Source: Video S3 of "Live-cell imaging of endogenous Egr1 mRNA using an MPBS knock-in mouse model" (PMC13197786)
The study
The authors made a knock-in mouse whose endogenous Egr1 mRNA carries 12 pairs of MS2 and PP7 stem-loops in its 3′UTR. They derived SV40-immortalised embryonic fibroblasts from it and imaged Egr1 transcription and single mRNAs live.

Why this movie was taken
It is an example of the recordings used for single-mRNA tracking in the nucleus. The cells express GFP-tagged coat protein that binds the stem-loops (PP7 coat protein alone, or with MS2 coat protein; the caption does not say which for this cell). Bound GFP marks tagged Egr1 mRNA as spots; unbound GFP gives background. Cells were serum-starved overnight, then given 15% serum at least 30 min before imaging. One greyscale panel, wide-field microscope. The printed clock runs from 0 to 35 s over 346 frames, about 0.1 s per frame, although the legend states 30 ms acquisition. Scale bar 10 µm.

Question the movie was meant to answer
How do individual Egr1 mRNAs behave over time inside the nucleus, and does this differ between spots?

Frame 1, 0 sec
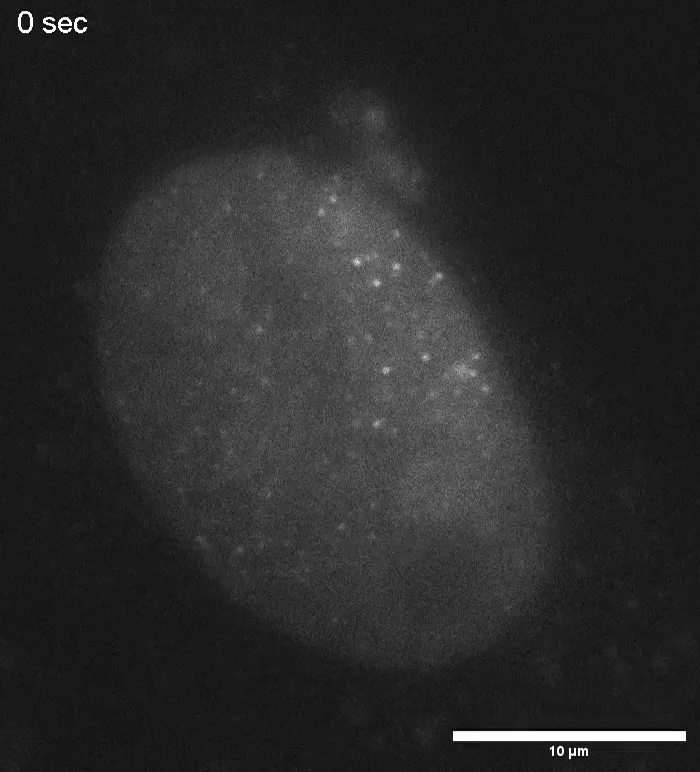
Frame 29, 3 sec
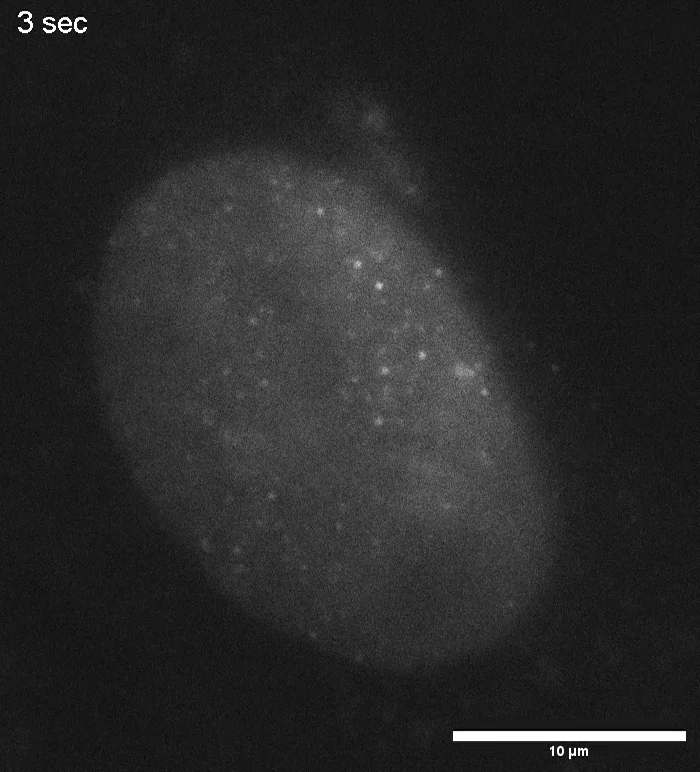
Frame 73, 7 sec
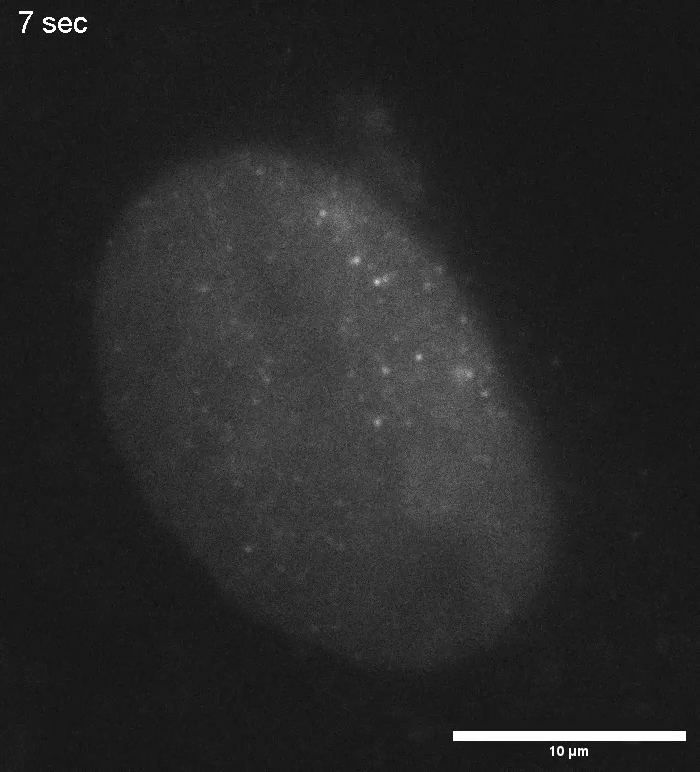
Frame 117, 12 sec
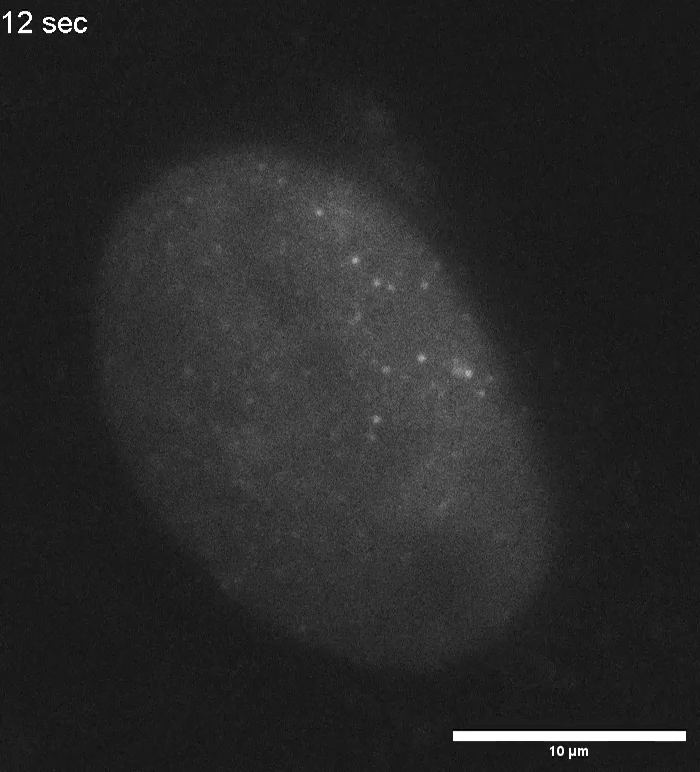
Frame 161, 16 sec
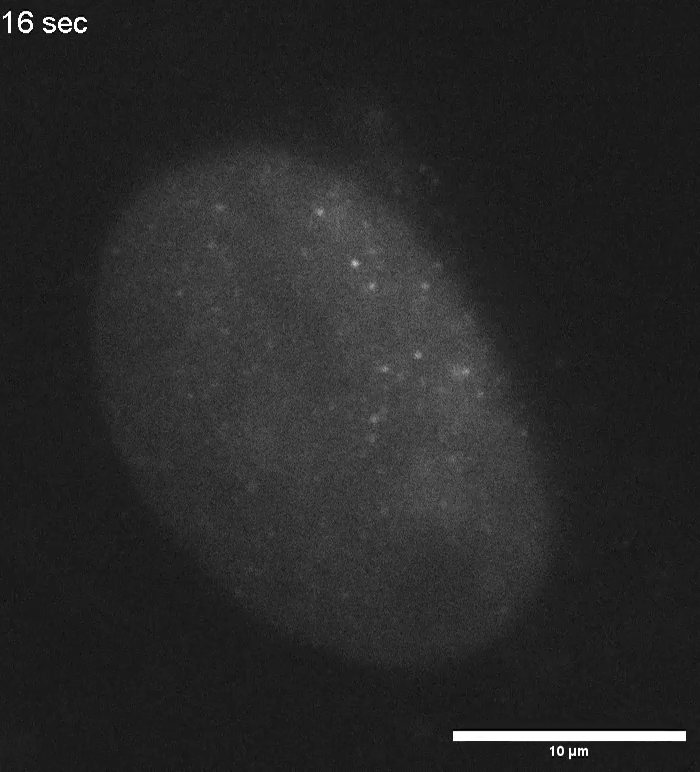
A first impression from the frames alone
Neighbouring held RNAs differ greatly in how tightly they are held. The RNA nearer the nuclear centre stays within about 0.05 µm in one direction in nearly every sampled frame for 35 s, with only a slow drift of about 0.2 µm in the other. Its neighbour wanders over roughly 0.3 by 0.45 µm in the same frames. They share the cell and nearly the same depth, so drift and focus cannot easily explain the difference. The tight one could be bound to slow chromatin or still at a gene, and the loose one on a longer tether or in a larger pocket. The notes pool them under one 0.2 µm limit, but there may be two kinds of holding.

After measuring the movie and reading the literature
Neighbouring nuclear RNAs jiggle by different amounts
In one cell, two RNA-like spots 1.6 µm apart really do move by different amounts for 35 s, but they lie within a spread of nine tracked spots and the looser one is briefly as still as its neighbour, so two separate kinds of holding are not shown.

What is missing comes first: this is one pair in one cell. No other supplied movie is a comparable nuclear record, and nothing labels chromatin or the Egr1 gene. The cause of the holding is therefore untested.

What is seen is solid. In this serum-stimulated fibroblast nucleus several GFP-marked Egr1 RNAs stay put for 35 s. The first reader said that of two neighbours one is held much more tightly. I fitted both in all 346 frames. They average 1.64 µm apart. The inner spot, A, has a mean-squared displacement of 0.0030 µm² at 1 s; its neighbour, B, 0.012 µm². The ratio reaches 6.3 at 5 s. B moves more in 8 of 9 time windows.

The usual artefacts fail to explain it. Nuclear drift accounts for about half of A's slow slide but not for the difference. The spots have equal widths, so focus is similar. Static spots implanted at matching brightness show far less motion, and the tighter RNA is the dimmer one. One shared random process essentially never gives this ratio. Clean, round images keep it, so B is probably not several RNAs strung together. Video compression does not freeze either spot. It is not universal: of seven neighbouring pairs five differ clearly, or two of four if two imperfect tracks are left out.

'Two kinds of holding' is weaker. Nine hand-fitted spots run from 0.003 to 0.022 µm² without a clear gap, and one broad distribution fits best, also for 128 automatic tracks. These tests could miss two broad classes, and for the 20 longest slow tracks the result is nearly a tie. B is not fixed in character: in one early window it is as still as A, and it loosens over the movie. Its displacement still rises at 10 s, so a simple larger pocket is not seen. Brightness does not mark A as an active gene, but a site with one or two transcripts remains possible.

The paper's 0.025 µm² cut would call both stationary at 1 s, and its one stationary example moves like A. The spread within that class is not shown in Figure 6 or Figure S3.

The nearest known result is nuclear mRNA particles changing mobility in insect cells; chromatin mobility also varies in micrometre patches. My inference is that these RNAs report a broad, changing range of local constraint: a new case of a known kind.

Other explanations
1. Two discrete kinds of holding (bound v tethered or pocketed). For: 4-6x difference; exponents 0.36 v 0.70. Against: intermediates, B's quiet window, and B's MSD still rising at 10 s, not a plateau. About 20%, not excluded.
2. A is an RNA still at its gene. For: up to four Egr1 sites per nucleus; A is very still. Against: A's initial peak equals B's (44.4 v 43.7) and does not stand out from the brightest spots (52-39), while sites in Video S1 look much larger and brighter. A site with one or two transcripts is not excluded. About 10%, overlapping with 1.
3. Both report local chromatin, slow at A and mobile at B. Chromatin mobility is patchy at 0.3-3 µm in U2OS cells (PMC7168861). A possible mechanism for the best explanation; untested here.
4. Drift, focus, localisation or compression artefact: rejected by checks. Under 3%.
5. B is several RNAs joined: present in all frames, round in 92%, few second peaks, difference kept in clean frames. About 5%; two unresolved RNAs moving together are not excluded.
6. One shared process, chance difference: rejected by simulation.

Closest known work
Nearest: PMC4333372 (opened). Single Balbiani ring mRNA particles in insect nuclei show phases of reduced mobility and state transitions. Same: one nuclear mRNA changes mobility. Differs: mostly mobile particles in giant insect nuclei. Left as new here: long-held endogenous mammalian mRNAs, micrometres apart, differing 4-6-fold, in one cell.
PMC7168861 (opened): bulk chromatin mobility forms a 0.3-3 µm mosaic changed by serum. Same length scale; DNA and Pol II, not RNA.
PMC535927 (opened): inert nuclear particles are confined or obstructed according to local chromatin density and hop between corrals; not RNA, slow sampling.
PMC13039108 (opened): Klf4 loci subdiffuse (alpha 0.48) without multimodality; DNA loci.
PMC10997330 (opened): slow-moving zone of transcripts around the gene; no single-RNA mobility.
PMC5501912 (opened): review whose reference list includes Siebrasse 2008 (discontinuous mRNP movement) and Veith 2010 (binding to intranuclear structures); those were not opened.

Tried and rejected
Attempts to remove the A-B difference, all failing: outline drift correction and common-mode correction, implanted static spots and shared-process null, clean-frame elliptical fits and second-peak search, compression check and windowed clean-frame comparison. Search for two classes: none found, weak power, near tie for long slow tracks. Mobility does not follow brightness in nine spots (rho -0.12, p 0.77). First registration script failed on an option; rewritten and sign tested. Not every neighbour pair differs: B-P 1.31x and H-P 1.49x at 1 s.

